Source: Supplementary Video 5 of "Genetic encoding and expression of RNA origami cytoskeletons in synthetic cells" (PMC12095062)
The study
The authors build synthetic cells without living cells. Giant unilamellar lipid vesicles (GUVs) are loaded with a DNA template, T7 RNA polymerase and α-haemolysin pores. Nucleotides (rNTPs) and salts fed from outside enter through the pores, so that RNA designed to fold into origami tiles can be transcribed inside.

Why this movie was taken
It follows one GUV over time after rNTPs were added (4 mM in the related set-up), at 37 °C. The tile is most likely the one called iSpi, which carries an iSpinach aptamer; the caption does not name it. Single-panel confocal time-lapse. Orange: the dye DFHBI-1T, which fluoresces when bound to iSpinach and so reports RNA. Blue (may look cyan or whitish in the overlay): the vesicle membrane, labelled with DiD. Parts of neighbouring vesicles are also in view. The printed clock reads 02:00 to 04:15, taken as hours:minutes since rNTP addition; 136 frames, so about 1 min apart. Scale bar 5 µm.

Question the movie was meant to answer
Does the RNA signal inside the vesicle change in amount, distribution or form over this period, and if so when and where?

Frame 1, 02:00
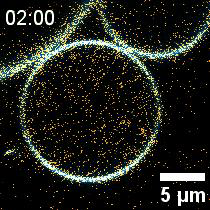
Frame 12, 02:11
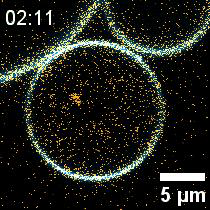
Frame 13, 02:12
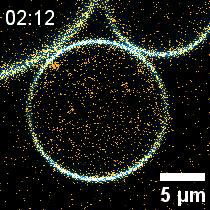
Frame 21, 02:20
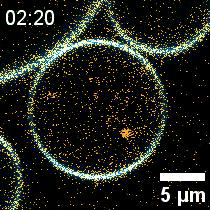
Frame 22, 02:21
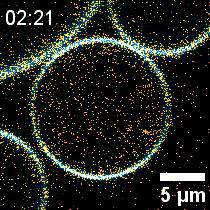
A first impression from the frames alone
Clustered RNA rises strongly while the dispersed aptamer signal stays flat, as expected near a solubility or critical assembly concentration. Seen: the lumen goes from almost purely scattered signal with clusters of about 1 µm (02:00-02:20) to bodies 3 µm or more long (04:05-04:15). My earlier measurements gave a clustered share of about 2% in the first 17 min and about 19% in the last 17, with the dispersed part flat or slightly lower and total lumen signal up about 11%. Known: in nucleated polymerisation or phase separation, once a threshold is passed, new material enters the assembled phase and the free concentration stays clamped. Inference: transcription probably continues and the added RNA ends up in assemblies. Alternatives: the flat dispersed signal may be mostly free dye or background, or dye may be limiting. Averaged over many frames, cluster area in a section estimates volume fraction without size bias, so the trend is not simply due to larger bodies crossing the plane more often. This assumes that bodies are spread evenly through the height of the vesicle.

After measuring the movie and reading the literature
RNA clumps grow while scattered RNA slightly falls
In one artificial cell making RNA building blocks, the share of the RNA glow found in clumps rose from about 5% to 21% in just over two hours while the scattered glow fell slightly, but whether a fixed solubility limit causes this was not tested.

The tests that a clamped concentration needs could not be run: whole-volume stacks, a template or rNTP series, and controls without polymerase or aptamer. What follows is one vesicle (1 of 1 followed in full) in one plane.

The observation holds. Between 02:00-02:16 and 03:59-04:15 the share of dye events in clusters rises from 4.7% to 20.7%, and threshold-free pair correlation rises by quarter. In a central disc, frames with clusters go from 3 of 17 to 15 of 17. The dispersed level is not strictly flat: it falls 7% (CI 4-10%), or 14% in the central disc. Total signal rises 14%, but only 4% until the last 17 frames.

The interpretation cannot be decided. Dispersed loss equals a third of the cluster gain to the end, or 61% of the gain to frames 103-119. Older RNA joining assemblies could thus supply much of the growth. It does not balance completely, and correcting display clipping enlarges the rise (x1.25), so some new RNA, dye brightening or focus change is also needed.

Several measurements count against a clamp. Total signal in 9 of 9 Video 4 vesicles rises 1.5- to 3.1-fold without a plateau, although clusters are unresolved there. The lower-left neighbour, with clusters in 0 of 102 frames, dips from 0.028 to 0.023 and returns to 0.029, so a near-level signal occurs without clusters; it may simply not express. Others favour a threshold: both cluster-free neighbours are dimmer than the central vesicle. The upper-right one rises to 0.037, probably through membrane spill.

Other measurements weaken my reading. Even 40-event injected blobs are found only 49% of the time, so dispersed includes missed assemblies. Weak early clusters near the edge are doubtful, and the outside region is not a clean blank in frames 1-68. Section radius falls 3.6% after frame 85; earlier growth is safe from this, the last-block jump is not.

The paper reports the main trend in Fig. 5b,c and Fig. S23, without separating the dispersed pool in the text searched. The nearest independent result is the plateau in dilute-to-condensed ratio of transcribed RNA nanostars (PMC11567899). What remains new is a small budget in one vesicle. I put assembly from dispersed RNA with modest synthesis at about 65% and a clamp at about 18%.

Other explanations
1. Free concentration clamped at a critical or solubility limit while transcription continues (about 18%). For: clusters rise while dispersed changes little; cluster-free neighbours are dimmer (0.023-0.037 against 0.047-0.057 in the central disc). Against: dispersed declines rather than holding; total rises only 4% up to frame 119; Video 4 totals rise in 9 of 9 GUVs without plateau (clusters unresolved); and the cluster-free lower-left neighbour ends where it began (0.0276, 0.0243, 0.0230, 0.0287, 0.0285, 0.0286), so a near-level signal needs no clamp. That neighbour may not be expressing. The upper-right neighbour rises 0.027 to 0.037 with no cluster, but its blue signal rises too, so membrane spill is likely. No dose series, polymerase-free or aptamer-free control was available.
2. Dispersed signal partly free dye or non-RNA background (sole cause about 10%, contribution likely). Outside is about 20% of the dispersed level; neighbours reach about half of it.
3. Focus or sampling (under 5% for the whole trend). Clusters rise while radius is nearly constant (frames 1-85); after that, including the last-block jump, focus drift, volume loss or sedimentation into the plane is not excluded.
4. Detection bias: contributes, since small bodies are missed, but pair correlation also rises.
5. Bleaching or limiting dye lowering the dispersed level (about 5%): the lower-left neighbour shows no net fall, though it dips 17% midway.

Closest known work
Nearest: PMC12095062 (opened, source), same system, reports area-fraction and mean-intensity growth; it does not split clustered from dispersed signal.
PMC11567899 (opened): co-transcribed RNA nanostars; in bulk, the ratio between nanostar concentration outside and inside condensates plateaus, read as a steady state of dilute and condensed RNA; also expressed in water-in-oil droplets. Differs: condensates rather than nanotubes, no fed GUV, a ratio rather than an absolute level.
PMC11289419 (opened): co-transcriptional condensates growing mainly by monomer addition; no vesicle in the passages read.
PMC5645730 (opened): critical monomer concentration for DNA nanotubes; no transcription.
PMC7695852 (abstract opening only): monomer buffering in DNA nanotube growth.
Left as new: only a clustered-versus-dispersed count over 135 min in one fed GUV.

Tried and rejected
Circle fits to the upper-right neighbour were unstable (radius 71 to 122 px), so its apparent rise to 0.106 was rejected as membrane in the mask; a fixed disc replaced it. A claim that the dispersed level is strictly flat was rejected: it falls 7-14%. A claim of strong continuing transcription in this GUV was rejected as unsupported. Brightness of events inside clusters was not used, because colour compression may brighten adjacent orange pixels (inference). Cluster measurement in Video 4 was not attempted at its resolution.

